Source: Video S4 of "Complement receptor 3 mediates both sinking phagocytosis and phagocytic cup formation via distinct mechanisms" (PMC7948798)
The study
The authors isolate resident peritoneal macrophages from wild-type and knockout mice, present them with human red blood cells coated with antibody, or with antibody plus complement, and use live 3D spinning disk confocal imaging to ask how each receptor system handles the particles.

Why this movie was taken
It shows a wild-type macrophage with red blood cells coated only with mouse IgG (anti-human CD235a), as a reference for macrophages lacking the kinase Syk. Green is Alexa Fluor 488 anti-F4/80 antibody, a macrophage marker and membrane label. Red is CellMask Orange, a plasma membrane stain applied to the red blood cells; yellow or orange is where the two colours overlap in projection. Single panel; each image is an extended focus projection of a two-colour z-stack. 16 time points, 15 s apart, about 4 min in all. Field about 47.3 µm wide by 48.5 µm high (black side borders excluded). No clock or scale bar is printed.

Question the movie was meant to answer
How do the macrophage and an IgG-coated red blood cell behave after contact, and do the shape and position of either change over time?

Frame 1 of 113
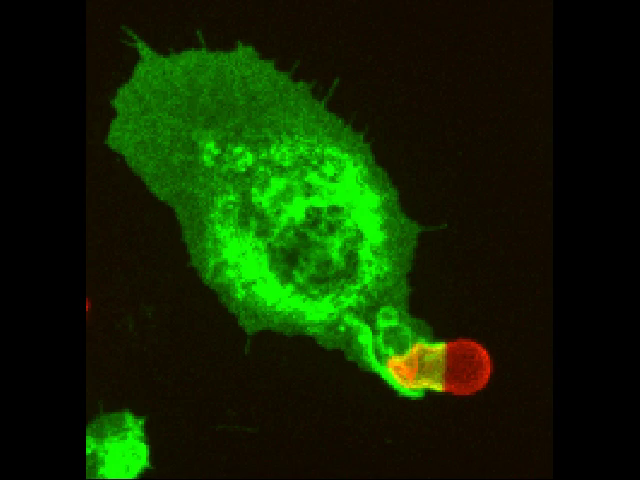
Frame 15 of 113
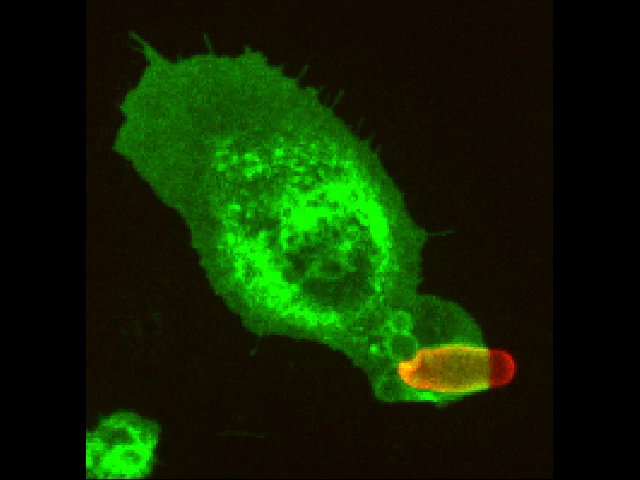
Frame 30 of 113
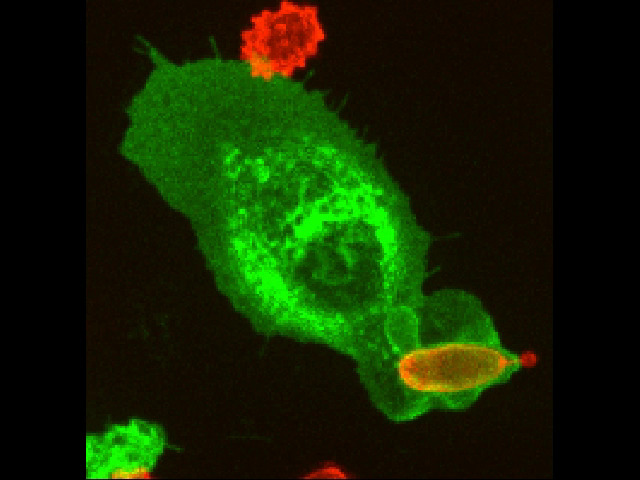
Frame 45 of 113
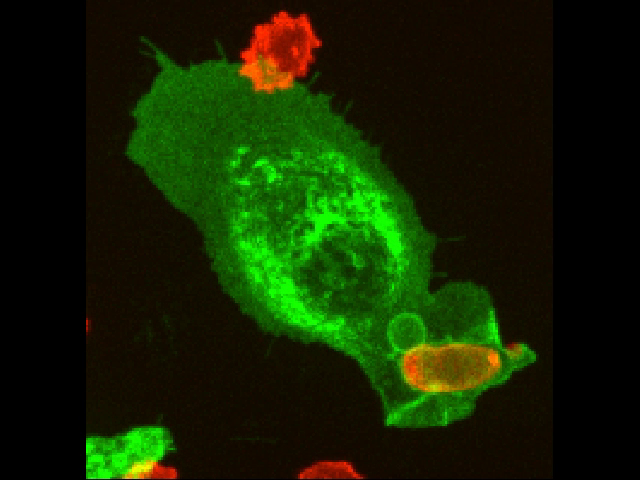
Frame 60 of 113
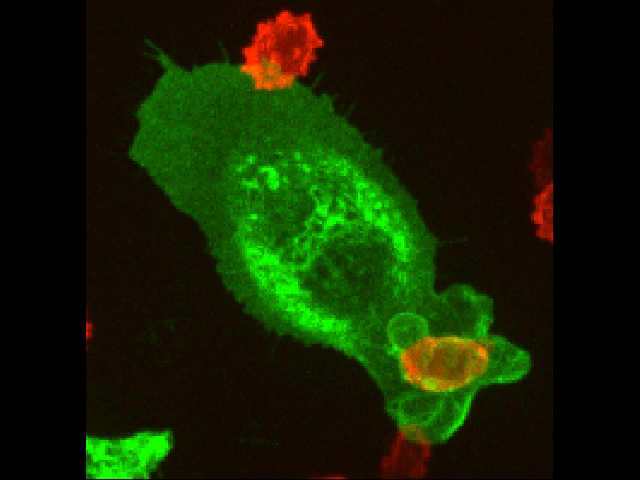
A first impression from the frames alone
The macrophage throttles its prey at the cup rim until the outer cap separates from the main body. Seen: the bare cap shrinks to a small bead on a CellMask-positive thread inside a tapering F4/80 collar. One time point later the thread is gone, the bead lies off-axis beside the collar tip, and the main body is blunt-ended with a bright CellMask spot. Known: myosin-II contributes to cup closure in other macrophages, and Dictyostelium can sever budded yeast. Inference: closure on an oversized, stretched soft target cuts it instead of simply covering it, a trogocytosis-like step inside ordinary IgG phagocytosis. A thread too fine to resolve could remain.

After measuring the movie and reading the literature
Closing macrophage cup pinches red cell tip
As a mouse macrophage closes around an antibody-coated human red blood cell, its rim squeezes the far end into a thread that fades almost completely within 15 seconds, leaving a small bead that the macrophage also takes in; the source paper already reports this and cites this movie.

First, what is missing. No bleaching, cytosolic dye, z-slices or actin/myosin data exist for this movie, so neither complete cutting nor its cause can be proved. The one continuity test I could run is mixed.

The observation is right and already published. Over five time points the uncovered cap of the red cell shrinks from 23.5 to 2.6 µm² as the green rim advances and the cell stretches. Frames between time points are repeats. The rim then tapers to a collar holding a thread about half a micrometre wide, leading to a bead. Fifteen seconds later the body end is blunt with a bright membrane spot, and the bead lies off to the side.

How complete is the break? The highest grey level at which bead and body remain joined falls from 84 to 13. Blank macrophage gives a median of 2 and a maximum of 11. So most of the bridge is lost, but a trace remains that could be blur or a fine tether. A looser comparison had suggested no residue; I do not rely on it. Later, bead and body overlap in projection at several time points, and their joining level at the end is 21-42, well below the bead peaks of 133-151 but above blank cell.

The bead does not come from elsewhere: it is continuous with the red cell beforehand, and the 3D rendering of the same event, Video S5, shows it at the collar tip, then beside it, then covered. It is still visible beside the rounded-up body at the end. The first reader stopped before this second uptake.

Two of two testable events show it. In Video S2, a different cell, the body end also turns blunt and bright, with a distinct red spot beyond it, though the dip between them never reaches background and the spot is unresolved in the last frame. Videos S1 and S6 show no fragment but are surface renderings. Both positive events are wild-type cells with IgG targets; I claim nothing wider.

Best reading: the closing cup pinches the tip off. Constriction is seen; scission (about 75%) and contractile cause are inferred. 'Trogocytosis-like' fits poorly, since the bulk is eaten first.

The paper says tips were "frequently pinched off", calls Videos S4 and S5 "a nice example", arrows the S2 tip in Fig. 1B and draws it in Fig. 12. Dictyostelium severing of budded yeast and macrophage constriction of soft gel beads are the nearest relatives. Little is left as new: a measured time course, and the bead's uptake in one event.

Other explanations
1. A fine tether persists at TP6. For: residual joining level 13 (null maximum 11), and resolution is poor. Against: an 85% drop, blunt body end, off-axis bead. About 20%.

2. A separate red-cell vesicle in projection. Against: the bead is continuous with the body at TP4-5 and is followed in 3D. About 2%.

3. Spontaneous tip vesiculation not driven by the cup. Against: the neck lies at the F4/80 rim and the cap shrinks as the rim advances. About 5%; no inhibitor test.

4. Frame or display artefact. Against: the state holds at later time points and in the S5 rendering. Below 1%.

Rivals 1 and 3 can overlap with parts of the main reading, so these are not a partition.

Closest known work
PMC7948798 (opened): nearest. It reports this event in this movie. Left as new: only a measured time course, and a bead followed to the end.

PMC3022777 (opened): Dictyostelium cups sever budded yeast at the neck. Same: a cup cuts prey. Differs: pre-formed neck, outer part stays outside, myosin-II absent during uptake.

PMC8585483 (opened): macrophage FcR cups constrict soft IgG gel beads, with myosin-II rings at attempted partial eating (about 14% of events). Differs: the gels cannot easily be severed.

PMC8191298 (opened, keyword passages): commentary on the source paper; no pinching in the passages returned.

PMC12716991 (abstract only): low target cortical tension favours trogocytosis.

PMC3022012 (abstract only): macrophage trogocytosis of rituximab-coated B cells.

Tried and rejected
Withdrawn from the first draft: that the TP6 gap is indistinguishable from no thread, and that bead signal is steady.

Lysis of the pinched cell, which the authors suggest, cannot be tested here: membrane dye only. Summed body red falls 519.5 to 364.2 from TP6 to TP16, but projection and outline changes make that unsafe evidence.

S2 fragment area is unreliable: at a fixed threshold the spot merges with the body at several time points. Video S15 cannot help, as its caption describes a green-only reconstruction.

